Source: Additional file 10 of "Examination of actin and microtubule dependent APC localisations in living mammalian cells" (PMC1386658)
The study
The authors express human APC fused to GFP in cultured mammalian COS-7 cells, film where it sits and how it moves by time-lapse fluorescence microscopy, and test the effect of drugs acting on microtubules or actin and of deleting parts of the protein.

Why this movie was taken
It is the live microtubule-depolymerisation experiment. Living COS-7 cells transiently express full-length GFP-APC, and nocodazole, which depolymerises microtubules, is added to 5 µg/ml at the beginning of the recording. It is a single panel and a single fluorescence channel, shown in inverted grey (GFP-APC signal dark). Microtubules, actin and junction proteins are not labelled. The authors' fixed overlays mark GFP-APC they call microtubule-associated (arrow) and junction-associated, at cell-cell contact (arrowheads). Widefield imaging, 63x oil lens, 37 °C, one frame every 10 s, 77 frames; no clock is printed. The scale bar length is not stated for this movie (10 µm in most of the paper's other figures).

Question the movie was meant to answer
What happens over time to the GFP-APC at each of the marked places after nocodazole is added?

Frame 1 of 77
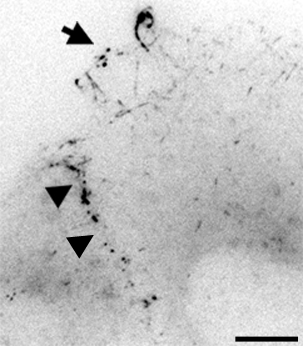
APC, a large tumour suppressor scaffold, binds microtubules directly and through partners such as EB1, and it also binds β-catenin. In other cells it travels along microtubules on kinesin and gathers near their growing plus ends, where it can stabilise them, while a separate pool sits at the cell cortex. Here, GFP-APC occupies both kinds of place in touching COS-7 cells. At the free margin beside the arrow, it forms bright clusters, thin straight streaks and a small hook, and a thick curl lies at the edge nearby. These shapes suggest APC strung along single or bundled microtubules, some bent where they meet the membrane, though tubulin is unlabelled. Short streaks scattered through the large cell, many pointing toward its periphery, are probably APC on other microtubule ends. Along the contact by the arrowheads, GFP-APC instead sits in a chain of separate puncta, with branching streaks at its upper end that could still be microtubule-linked. A diffuse haze, stronger in the thicker cell regions, probably includes soluble protein.

Nocodazole binds tubulin and blocks its assembly, so dynamic microtubules should shrink. The experiment asks which GFP-APC needs that track to stay in place. Nocodazole has only just been added, so this frame serves as the near-untreated reference, with both pools intact.

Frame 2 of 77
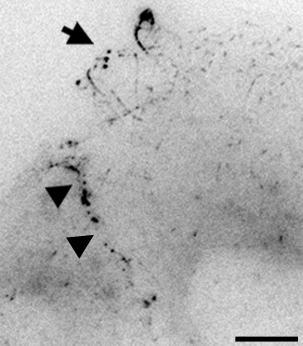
Within 10 s, the two GFP-APC pools already differ in mobility. Beside the arrow, the paired straight streaks are replaced by one curved streak whose outer end bends along the cell margin, the small hook has drawn into a compact spot, and the crossing streaks deeper in have redistributed along their lines. This fits APC riding on microtubules that slide, bend against the membrane or change length, with APC also moving along them. Short streaks across the large cell's periphery have mostly changed position, and none can be matched confidently between frames 10 s apart.

Along the contact, the main puncta hold their places, as expected if they are anchored to the cortex rather than carried on a moving track. The branching streaks at its upper end have thinned and become more dotted, supporting the idea that they were microtubule-linked.

None of this need be nocodazole: dynamic microtubules rearrange this quickly untreated, and long filamentous rows of APC remain, so widespread depolymerisation is not yet evident.

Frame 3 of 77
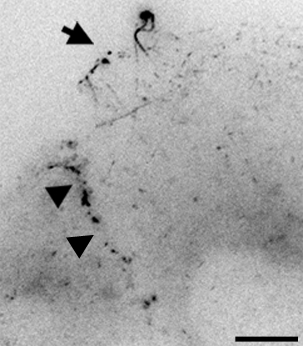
GFP-APC at the free margin is still rearranging, while the contact pool stays put. Beside the arrow, the curved streak has given way to a beaded row lying along the cell edge, with only a faint tail leading inward. Two of the neighbouring clusters now form a single larger one. This is what APC-loaded microtubule ends would do if they were pushed or swept along the membrane, bringing their APC clusters together, though clusters could also have moved along the filaments themselves.

Deeper in, the oblique row has become thinner, more even and traceable closer to the margin, so its APC has probably spread along a persisting microtubule. Growth or sliding of that microtubule is also possible. The streak that crossed it has faded, from APC leaving, shortening of the microtubule or a focus shift.

The thick curl keeps its overall form, short peripheral streaks remain, and the main contact puncta barely move. Filamentous APC therefore persists, with no clear nocodazole-specific loss yet.

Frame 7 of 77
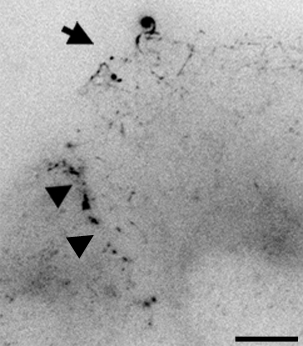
Some microtubule-linked GFP-APC is now losing its filamentous arrangement about a minute into nocodazole, as expected if tracks are starting to disassemble. The long oblique row behind the free margin thins, breaks into short pieces and is gone within 40 s. Its microtubule may have shortened or broken, or the APC may have come off it; a focus shift is less likely because nearby structures stay sharp.

Beside the arrow, the large cluster separates from the edge row within one frame, moves inward and rounds up, while the remaining row bends into a peak whose inner arm reaches toward it. The thick curl also compacts, its head rounding as its stem shortens and bends, probably because APC-rich bundles are losing the straight support that extended them.

Depolymerisation is incomplete. Inward of the curl, a row of dots joins by frame 4 into a straight streak about 5 µm long (if the bar is 10 µm) that lasts to the end of this interval, so APC has probably spread along a surviving microtubule, and rows now run along the adjacent margin. The main contact clusters stay in their line, but the largest condenses toward its lower end, its centre moving about 0.6 µm along the junction, while the next shifts about 0.3 µm. The contact pool is retained as other tracks vanish, though it is not rigid.

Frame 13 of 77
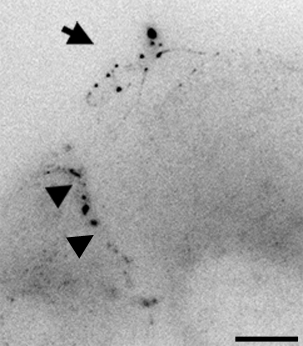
Nocodazole now appears to be stripping away most of the tracks that hold microtubule-linked GFP-APC, and the protein is gathering into compact granules. The short streaks across the large cell go first, largely between frames 8 and 10, probably because dynamic microtubule ends shrink and lose their APC. Focus also softens over the same frames, since the lower contact dots blur and lose about a third of their contrast, so part of the fading in the thicker cell body may be optical. In the thin margin, where the granules stay sharp, the loss is harder to explain that way.

Near the arrow, APC-decorated filaments first bend into a narrow loop, then break up into separate beads from about frame 11, leaving only a faint curve. The curl's head compacts and shifts inward while its stem resolves into dots. Some dots carry thin tails, as if APC were collecting at the ends of shortening filaments; coalescence along them is also possible. A line along the margin and one leading inward remain, so some microtubules, perhaps more stable ones, probably survive.

At the contact, the main clusters keep their order but shift about 0.4–0.6 µm along the junction (if the bar is 10 µm), while the largest resolves into two parts and the upper branches thin. APC's retention at the contact seems independent of these tracks, but the shape and exact position of its clusters may not be.

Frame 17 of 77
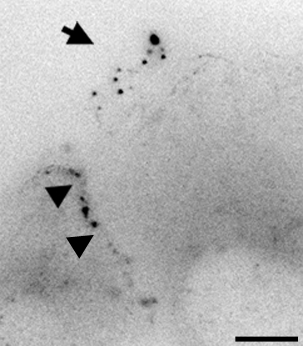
The margin filament that outlasted the others is now coming apart, as expected if its microtubule is shortening. It separates from the granule at its outer end, and over the next 20 s its free end recedes along the cell edge, briefly carrying a denser spot of GFP-APC. If the bar is 10 µm, the end moves about 1–2 µm per 10 s, plausible for a depolymerising microtubule, though APC sliding or detaching could look similar. The filament leading inward breaks into dots and fades, so my earlier suggestion that these two were stable now looks too strong; they were probably just slower to go. Faint curved and oblique traces remain.

Near the arrow, the dots left by the loop appear to merge partly, leaving fewer round granules. The largest granule creeps inward, perhaps because the margin is retracting slightly. Along the contact, the main clusters stay in line while the upper streak breaks into dots, again separating position, which is retained, from shape.

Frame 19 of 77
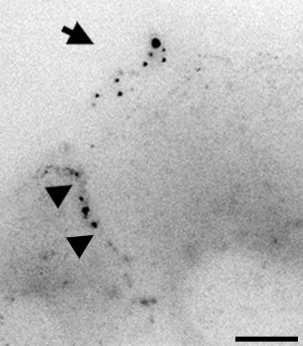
The GFP-APC left behind by the disassembling filaments now moves inward as a group, probably carried by the cell cortex. Most granules near the arrow shift about 0.3–0.6 µm inward in 20 s (if the bar is 10 µm), while the contact clusters stay still, so this is not stage drift. That speed suits margin retraction or actin retrograde flow. In other cells, nocodazole releases GEF-H1 and raises RhoA-driven contractility, but actin is unlabelled here.

One weak dot near the outermost granule instead moves outward as its thin tail disappears, so some APC may still follow a filament remnant. Another granule dims into a haze, through dispersal or focus loss.

The remaining margin arc fades into separate dots, fitting continued track loss. Behind it, a dot on the oblique line becomes a short streak displaced outward, so a few tracks probably persist. The main contact clusters hold their positions, strengthening the case for anchorage independent of these tracks.

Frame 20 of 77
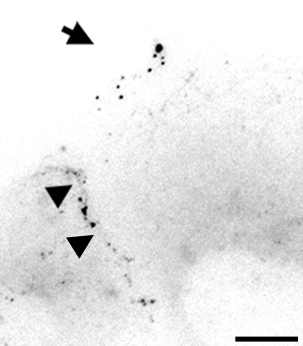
The cortex near the arrow probably continues to draw the leftover GFP-APC granules inward. Most of them, including the largest, move the same way as before, by roughly 0.3–1.2 µm (if the bar is 10 µm), while the main contact clusters shift by no more than about 0.3 µm. This is more than one interval's movement so far, but the abrupt change in background and sharpness suggests a refocus, possibly with a pause, so I would not call it acceleration. The unequal shifts also suggest that the granules are not rigidly linked.

The sharper focus works as a check on the earlier losses. The lower contact dots return to about their starting contrast, so this is existing APC brought back into view rather than new recruitment, yet the many short streaks of the large cell do not come back. Their disappearance was therefore mostly real, as expected if nocodazole removed the dynamic microtubule ends that carried APC. The granule I described as dimming is compact again, so it had lost focus rather than dispersed.

A faint oblique line of APC behind the margin is still visible, so at least one filament probably survives. The margin arc can no longer be traced, but the display is saturated near the free edge, so very faint remains would be hidden. The contact pool remains anchored, though its largest cluster now looks more angular.

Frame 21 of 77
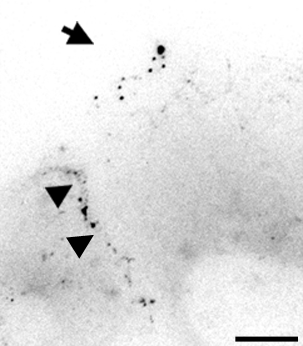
The last APC-decorated filament behind the free margin now seems to be giving way. The oblique line I took for a survivor is no longer continuous, leaving one discrete dot and a short streak along its former course. This fits its microtubule shortening or shedding APC, although so faint a line could also slip out of focus. A faint streak near the margin farther along suggests that some linear APC remains.

The leftover granules near the arrow no longer move as one group. The largest granule and those just behind it go inward by about 0.4–0.5 µm (if the bar is 10 µm) and others barely shift, while the outermost granule edges outward and the weak dot behind it closes in by about 0.6 µm. Cortical flow alone would not readily explain this, so local remnants or diffusion probably contribute.

The main contact clusters keep their places and shapes, so that pool remains anchored as the filaments fade.

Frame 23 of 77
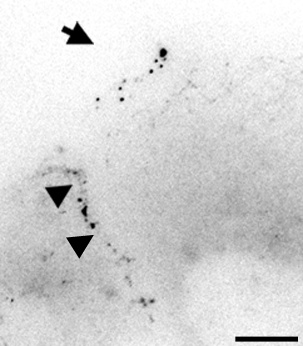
The leftover GFP-APC granules near the arrow are again moving inward together, while a few thin APC-bearing filaments persist behind them. Over 20 s the main granules shift about 0.2–0.6 µm (if the bar is 10 µm), with the largest moving furthest. The outermost one, which had edged outward, now joins them. The contact clusters move less than about 0.15 µm, so cortical flow or margin retraction probably still dominates. One granule near the largest instead moves sideways toward its neighbours, tightening that group, so local tethering or diffusion adds to the flow.

Farther in, the discrete dot on the oblique line first draws out into a short streak, then gives way to faint crossing lines. The oblique line is traceable again, so my last note was too quick to call it nearly lost; some nocodazole-resistant microtubules probably remain, with APC spreading along them, although a focus change could also reveal such faint lines.

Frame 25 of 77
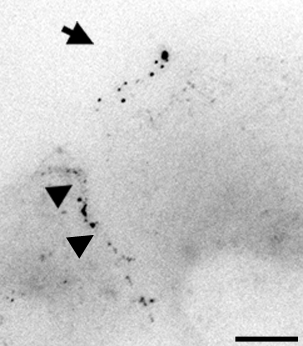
The leftover GFP-APC granules keep creeping inward, while the thin APC-bearing filaments behind them become more beaded. Over 20 s the largest granule moves about 0.5 µm (if the bar is 10 µm), but two of its small neighbours move only about 0.2 µm, so the group tightens. A tiny satellite comes to abut the largest granule and now shows only as a bump on it. This could be the start of coalescence, though simple overlap cannot be excluded. Cortical flow or margin retraction still fits the shared direction, with local tethering explaining the unequal steps.

Behind them, the upper part of the oblique line resolves into a few dots, as expected if its microtubule is fragmenting or APC is clustering on it. Farther inward, a faint streak sharpens into a dot with a short tail and persists, so some linear APC remains.

The main contact clusters move less than about 0.15 µm, so their anchorage still appears independent of the failing tracks.

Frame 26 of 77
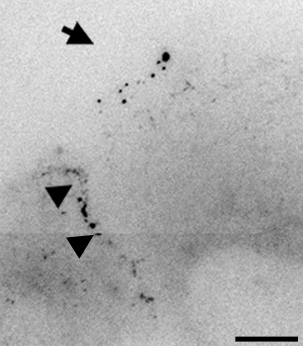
The leftover GFP-APC granules are still being drawn inward, and the largest has probably absorbed its small neighbour. The bump it carried is gone and its outline is smoother, which favours the coalescence I suggested over simple overlap, though a focus shift could also hide the bump. Most granules move about 0.2–0.4 µm inward in 10 s (if the bar is 10 µm), while the main contact clusters above the lower arrowhead move less than about 0.1 µm, so cortical flow or margin retraction still fits. Behind them, the dots on the oblique line are joined into a short branched streak, so some APC probably remains on filament remnants.

The main contact clusters remain anchored, although the largest looks more sinuous. A seam crosses the frame at the lower arrowhead, so the short dash on it and the rearranged, differently focused dots below cannot safely be read as APC recruitment or movement.

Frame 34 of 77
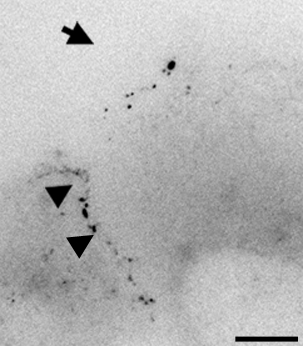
The granules of GFP-APC left behind by the lost tracks are still being hauled inward, now at a steady creep. Over 80 s those near the arrow move about 1.2–1.8 µm, roughly 0.2 µm per 10 s (if the bar is 10 µm), a rate typical of actin-driven cortical flow in other cells, though margin retraction remains possible. Small granules draw closer to each other and to the largest without clearly fusing. The branched remnant behind them barely moves and resolves into two dots, so it probably lies on a separate or more firmly held structure, with its last filament shortening or shedding APC.

At the contact, the main clusters drift only about 0.1–0.6 µm, while the largest rounds up and leaves a separate dot beside it. The chain below stays in place once the seam is gone, arguing against recruitment there. The arc above the contact looks more continuous, so some linear APC, of uncertain support, persists.

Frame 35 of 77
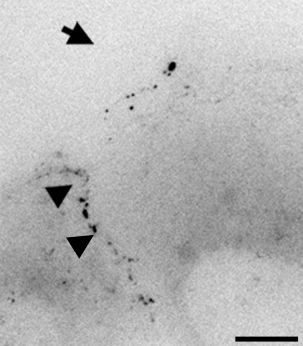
A little linear GFP-APC still survives in the cell interior, while the leftover granules keep creeping inward. The two dots into which the branched remnant had resolved lengthen within 10 s. One stretches sideways, and the other becomes a short oblique streak with a faint tail, while a nearby streak farther along shifts outward by about 0.4 µm (if the bar is 10 µm). APC has probably respread along short, nocodazole-resistant microtubules, or these have pivoted into the focal plane. Faint detail also sharpens elsewhere, so focus may contribute. Either way, my last note was too quick to suggest that the final filament was going.

Near the arrow, most granules move about 0.2 µm inward, matching the earlier cortical creep, but the one below the close pair moves about 0.4 µm, so local tethering or diffusion still adds to the flow. The main contact clusters shift only about 0.1 µm and remain anchored.

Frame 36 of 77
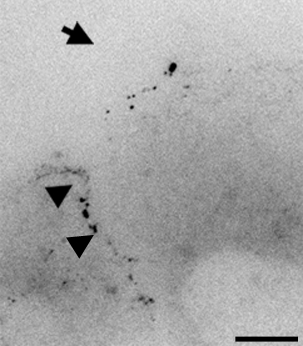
The surviving linear GFP-APC deep to the free margin is changing piece by piece rather than disappearing together. One of the two lengthened remnants keeps its stretched form, while the other shortens to little more than a dot. The streak that had shifted outward drops to less than half its contrast and is hard to see. A short microtubule could have shortened or shed its APC within 10 s, but the faintest dots of the lower contact dim too, so a focus change may explain the streak. Since one remnant stays elongated, the respreading I proposed in my last note remains possible for it, but is weakly supported for the other. Elsewhere, the arc above the contact still reads as a thin line and a short oblique streak persists in the neighbouring cell, so linear APC is not lost everywhere.

Near the arrow, most granules continue inward by about 0.15–0.25 µm (if the bar is 10 µm), matching the cortical creep. The one below the close pair instead edges back by about 0.1 µm, so its larger previous step was not sustained and suggests loose local tethering or diffusion. The main contact clusters move no more than about 0.1 µm and remain anchored.

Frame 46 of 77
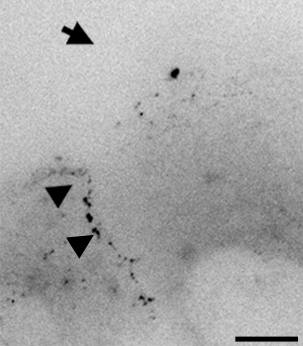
The large cell's cortex or margin probably keeps drawing leftover GFP-APC inward, but unevenly. Over 100 s the largest granule and its nearest neighbour move about 0.9–1.3 µm, those farther toward the contact about 1.6–2 µm, and the now-faint outermost one about 2.5 µm (if the bar is 10 µm). A gradient like this fits margin retraction or cortical flow better than independent diffusion.

The former remnant dot behind them also moves inward, by about 1.7 µm, but in steps: it covers much of the distance between frames 38 and 41 and then hardly moves until frame 45. It is therefore not permanently held, although a steady flow alone would not give such a stop-and-go path, so it may stay tethered and be released at intervals. Two satellites close in on the largest granule and become indistinct from it, suggesting coalescence, though overlap remains possible. A faint beaded row near the margin farther along emerges after focus recovers, so some linear APC probably persists.

The main contact clusters keep their order but shift about 0.5–0.9 µm toward the large cell, while the lowest dots barely move. The junction itself probably bends, carrying its anchored APC with it rather than releasing it.

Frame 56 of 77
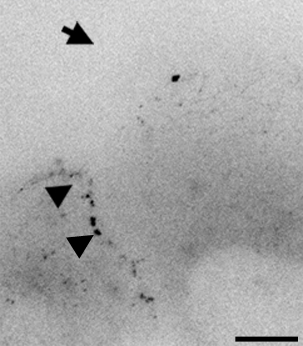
The large cell keeps drawing the leftover GFP-APC granules inward, but more slowly, and the largest granule is now losing APC. Over 100 s the largest moves about 0.8 µm and the faint outermost one about as far, against roughly 1 and 2.5 µm before (if the bar is 10 µm), so retraction or cortical flow is probably easing. The largest granule also shrinks, its signal falling by more than a third while that of the largest contact cluster stays level, so bleaching alone cannot explain it. It probably disperses or sheds APC, although movement out of the focal plane could contribute.

Granules still reorganise locally: one of a close pair leaves its partner and travels about 1.7 µm to sit beside a brighter neighbour without clearly fusing, so they are not rigidly linked. The beaded row near the margin is no longer traceable, while fainter oblique streaks appear nearby; shifting focus could explain both. The arc above the contact now runs as a thin line to a persistent dot at its far end, so linear APC survives in the neighbouring cell, perhaps on resistant microtubules.

At the contact, the main clusters shift another 0.2–0.8 µm toward the large cell, while the lowest barely move, supporting junction bending. The uppermost cluster resolves into separate dots, so anchored APC can be remodelled without leaving the junction.

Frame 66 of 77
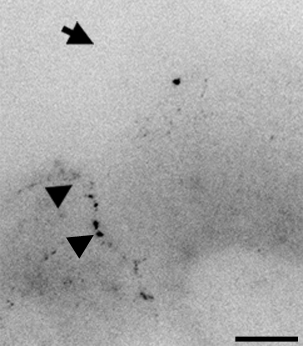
The large cell's cortex probably still draws leftover GFP-APC inward, but the slowdown I described in my last note is not general. Over 100 s the largest granule moves only about 0.5 µm, against 0.8 µm before, while a small one just inward of it moves about 0.9 µm. The close pair nearer the contact draws together, and a single dot then continues inward, about 2 µm in all, fastest midway (if the bar is 10 µm). That dot may be the pair merged or one member alone. The small granules fade, through APC dispersal, bleaching or slight defocus.

Beside the largest granule, a thin, beaded GFP-APC streak recurs in several frames and is now clearest, so a short resistant microtubule probably persists there. The arc above the contact loses its distinct end dot and becomes fainter.

The main contact clusters keep their order and shift another 0.4–0.8 µm toward the large cell, while the lowest move about 0.3 µm or less. Continued bending of the junction fits, with its APC still anchored.

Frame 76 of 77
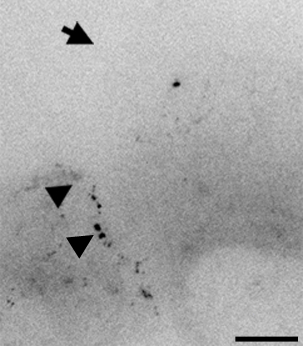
By about 12.5 minutes in nocodazole, GFP-APC at the contact is still anchored, while the last filament-like APC is becoming harder to detect. The thin streak beside the largest granule fades by the middle of this interval, and the arc above the contact breaks into a diffuse patch. Resistant microtubules may be shortening or shedding APC, but faint oblique streaks briefly appear farther inward in the large cell, so focus contributes and some linear APC probably remains.

The largest granule creeps inward by about 0.4 µm in 100 s (if the bar is 10 µm), close to its previous rate, so residual cortical flow or margin retraction persists. Its small neighbours stay faint.

The main contact clusters shift about 0.4–0.6 µm toward the large cell, keeping their order, while the lowest barely move, again fitting junction bending. The two largest become more compact and draw slightly closer together, by about 0.15 µm, without merging. Contact APC therefore remodels locally without needing the lost tracks for its position, although unlabelled resistant microtubules there cannot be excluded.

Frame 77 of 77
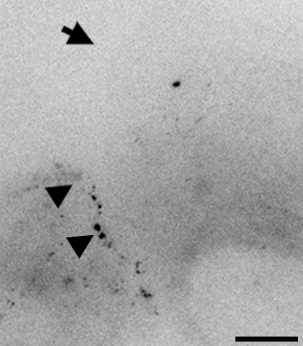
The two GFP-APC pools end the recording in clearly different states, with little change over these last 10 s. The largest leftover granule and the main contact clusters move less than about 0.1 µm (if the bar is 10 µm), too little to show whether inward creep or junction bending continues. Behind the granule, a faint oblique patch becomes a short straight streak, and a dot deeper in the large cell lengthens slightly. Some APC may therefore still lie on short, nocodazole-resistant microtubules, although at this faintness a small focus change would look the same.

Across the movie, APC at the free margin lost most of its filamentous arrangement within about three minutes. It gathered into granules that were then drawn inward, probably by cortical flow or margin retraction. Contact APC remodelled and shifted with the junction but stayed in its chain, so its retention does not appear to need the dynamic microtubules lost elsewhere. What anchors it there, perhaps actin or junction proteins, cannot be told from this channel.

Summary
APC occupies two places in these touching COS-7 cells: filaments reaching the free margin, probably microtubules, and separate clusters along the cell contact. Nocodazole stops tubulin assembly, so dynamic tracks should shrink. For the first 50 s, APC-decorated filaments still bent and rearranged. By 60 s a long row broke up. Short peripheral streaks were largely lost at 70–90 s; focus softened then, but they did not return when it was restored, so the loss was mostly real. By 120–160 s APC near the arrow lay mostly in round granules. A margin filament then receded and was no longer a traceable line by about 190 s. Faint linear remnants, perhaps resistant microtubules, appeared intermittently to the end.

The cell drew the granules inward, probably by cortical flow or margin retraction. Between 160 and 760 s the largest travelled about 8 µm (if the bar is 10 µm), slowing from roughly 0.4 to 0.04 µm per 10 s. Many smaller ones faded, and from about 450 s the largest itself lost about half its signal, while the largest contact cluster lost only about a tenth. Contact APC stayed in its chain. From about 6 min its main clusters moved some 2–2.7 µm toward the large cell, probably because the junction bent.

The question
Near the arrow, GFP-APC loses its filamentous pattern, gathers into granules and moves inward, leaving its original site (frames 7, 13, 17, then 25–77). At the arrowheads, APC remains along the contact throughout (frames 1, 17, 36, 77). It is retained, not motionless: between frames 1 and 17 the upper clusters shifted 1–2 µm along the junction, and their branched streaks thinned.

The movie answers the localisation question clearly. It answers the dependence on microtubules only partly, because tubulin is unlabelled, remnants may persist, and this recording has no vehicle control or washout. In an untreated cell filmed in the same study (additional file 9), filamentous APC persists at the free margin for 5 min while contact APC stays in its line, which supports the drug as the cause of the filament loss here.

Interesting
1. APC gathers into round granules as filaments vanish, and the largest appears to absorb neighbours before it shrinks. It may collect at shrinking ends: in an untreated cell of the same study (additional file 5), separate APC puncta coalesce at a shrinking microtubule tip and spread out again on regrowth. A condensate-like assembly is also possible, since part of APC forms fusing droplets in vitro (PMC7562749). Granule formation is clear; true fusion is uncertain. Imaging labelled tubulin with APC, photobleaching granules and washing out nocodazole would test this.

2. Granules share a decelerating inward movement, suggesting actomyosin flow or margin retraction. In other cells nocodazole releases GEF-H1 and activates RhoA, and a ROCK inhibitor prevents the resulting rounding (PMC7399486). I am confident of the movement but not its cause. A membrane marker and labelled actin would separate retraction from flow; blebbistatin or a ROCK inhibitor should slow a contractile process.

3. Contact APC becomes more compact, discrete clusters while the junction's upper part moves toward the large cell and the lowest clusters shift less than 1 µm. Unequal tension between the cells could do both. Remodelling is fairly clear; tension is a guess. Labelled cadherin or β-catenin, junction laser ablation and actin disruption would test whether APC follows junctional complexes, and vehicle-treated cells would show whether nocodazole is responsible.

